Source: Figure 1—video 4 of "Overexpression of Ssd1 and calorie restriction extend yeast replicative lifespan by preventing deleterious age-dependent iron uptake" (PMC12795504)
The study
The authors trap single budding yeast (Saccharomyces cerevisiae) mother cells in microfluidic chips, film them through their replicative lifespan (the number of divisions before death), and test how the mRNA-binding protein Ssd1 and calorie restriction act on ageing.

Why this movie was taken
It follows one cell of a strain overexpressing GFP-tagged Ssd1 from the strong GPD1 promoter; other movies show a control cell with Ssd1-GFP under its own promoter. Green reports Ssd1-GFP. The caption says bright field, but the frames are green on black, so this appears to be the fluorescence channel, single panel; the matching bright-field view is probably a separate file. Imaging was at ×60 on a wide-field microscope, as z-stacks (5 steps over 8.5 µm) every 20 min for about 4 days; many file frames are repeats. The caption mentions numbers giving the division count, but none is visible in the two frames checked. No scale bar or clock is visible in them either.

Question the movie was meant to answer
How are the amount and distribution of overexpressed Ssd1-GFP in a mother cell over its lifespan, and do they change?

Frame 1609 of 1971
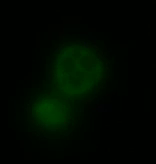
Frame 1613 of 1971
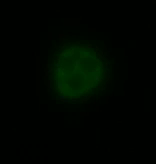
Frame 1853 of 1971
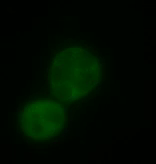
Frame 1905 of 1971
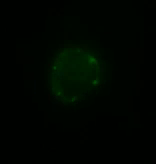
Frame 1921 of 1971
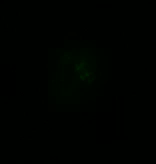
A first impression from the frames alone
Condensates that begin in the last cycle fail to clear, and no further bud forms before the cell's signal collapses. Earlier foci nearly always vanished within 20-40 min and the mother budded again. In the final cycle, foci or patches appear beside the large last daughter (about 1825-1853), are still present after she is gone (1866), hold their places around the rim (1905), and no new bud appears. The signal then collapses by 1921. The change is from reversible to unresolved, not simply the first appearance of foci. Failed dissolution might cause or report an unfinished cell-cycle exit. Falling ATP, acidification or general stress could produce both. The sequence is seen; cause and death are inferred.

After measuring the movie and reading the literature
Protein clumps linger as an old yeast dies
In one old yeast cell making extra Ssd1, the bright clump of the last division faded before the daughter left, and small dots then appeared at the cell edge and stayed about 100 minutes while the signal was lost, an end-of-life pattern the source paper already reports in general form.

The claim needs foci of the last cycle to survive division. In this one cell that test came out against it: 0 of 6 spots in steps 184-187 persisted to the next step, and none was detected at step 188, with the daughter still beside the mother. Cause, viability, pH and ATP could not be tested.

Overexpressed Ssd1, an mRNA-binding protein, gathers into condensates in ageing yeast mothers, usually when the bud is large, and these normally vanish by cytokinesis. This mother showed 11 earlier focus episodes by eye, and budded after all 11. In her last cycle a patch became a large blob and then a saturated focus (peak 132 at step 186), which was down to 12 two steps later.

After the daughter disappeared, about five dimmer puncta appeared at the rim and stayed about 100 minutes while signal was lost. They held place: 17 of 22 sightings had a next-step partner, against 2 of 26 for earlier foci and at most 10 of 22 under random rotation. These are repeated sightings in one cell. Restricted to bright spots the contrast is 4 of 6 against 4 of 22. My detector misses some edge foci, and early vacuole texture could hide dim puncta, although 60 preceding steps as dim gave one hit. A weak neck patch leaves continuity possible.

'No new bud' is true but weak: the final 100 minutes without a bud is matched or exceeded by two earlier gaps that ended in budding. In 3 of 11 earlier episodes foci were seen after the daughter had gone, and the cell divided again. Detachment follows cytokinesis, so this tempers rather than refutes the link to the end of life. Summed signal fell only 14% when the puncta appeared; the collapse came later.

The source paper already reports the general pattern. Its abstract says failure to resolve coincided with the end of lifespan; Figure 1D shows five or more foci mostly at lifespan ends, and Figure 2A shows persistent foci almost only there. It leaves cause or consequence open. Total GFP is plotted only to division 15, so the terminal fall is not shown there.

My reading, untested, is that the rim puncta more likely follow cell failure than cause it. Other work shows sharp cytosolic acidification after senescence entry, but this mother had just divided. What remains beyond the paper is small and rests on one cell: clearance, then apparent re-formation, which 20-minute sampling might score as persistence.

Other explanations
1) Failed dissolution blocks cell-cycle exit. For: timing only. Against: 0 of 6 last-cycle spots persisted; 3 of 11 earlier episodes had foci after daughter loss and the cell budded again; terminal unbudded time is within its earlier range. About 0.1. No intervention in the movie tests it.

2) General collapse (acidification, energy loss, volume change) precipitates remaining Ssd1. For: puncta appear as the level falls and the cell enlarges 7%; PMC7556870 finds sharp acidification after senescence entry and signal loss in some cells. Against: no sensor, summed signal falls only 14% at onset, and this mother had just divided rather than spent a long senescence. About 0.5; compatible with the best explanation.

3) Optical effect or autofluorescence in a dying cell. For: texture of similar absolute size early; granular cytoplasm in other old cells. Against: 60 previous steps as dim gave 1 hit; fixed positions exceed the rotation null; control death shows none, at different gain. About 0.15.

4) Puncta are remnants of the G2/M condensate. For: weak neck patch near one later spot; 20-min sampling. Against: 0 of 6 persisted, and spots surround the rim. About 0.25.

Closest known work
PMC12795504 (opened, nearest; the source): same end-of-life finding in 63 cells; preprint PMC12424809 seen in search only. Left as new: in one cell, clearance of the last bright focus before the daughter left, followed by fixed rim puncta.
PMC6097839 (opened): P-body puncta and Ssd1 increase in old cells, overexpression extends lifespan; no end-of-life focus dynamics in passages read.
PMC7556870 (opened): sharp cytosolic acidification after senescence entry; no Ssd1 result in passages read.
PMC4635334 (abstract only): one age-associated aggregate kept for the remaining lifespan, unlike transient Ssd1 foci.

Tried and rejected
- First detector had a wrong mother centre and counted vacuole texture; replaced, but the new one still misses edge foci at steps 31 and 90.
- Persistence tested at radii 3-6 px, against random rotation, and on bright spots only, which weakened it.
- Video 3 as this cell's bright field: about 232 steps against 197 and budding sides do not correspond, so not used to call death.
- Video 5 as a repeat: 173 steps detected, a bright focus nearly throughout, median 67 to 11; stage and bleaching unknown.
- 'No new bud' as evidence of arrest: rejected.

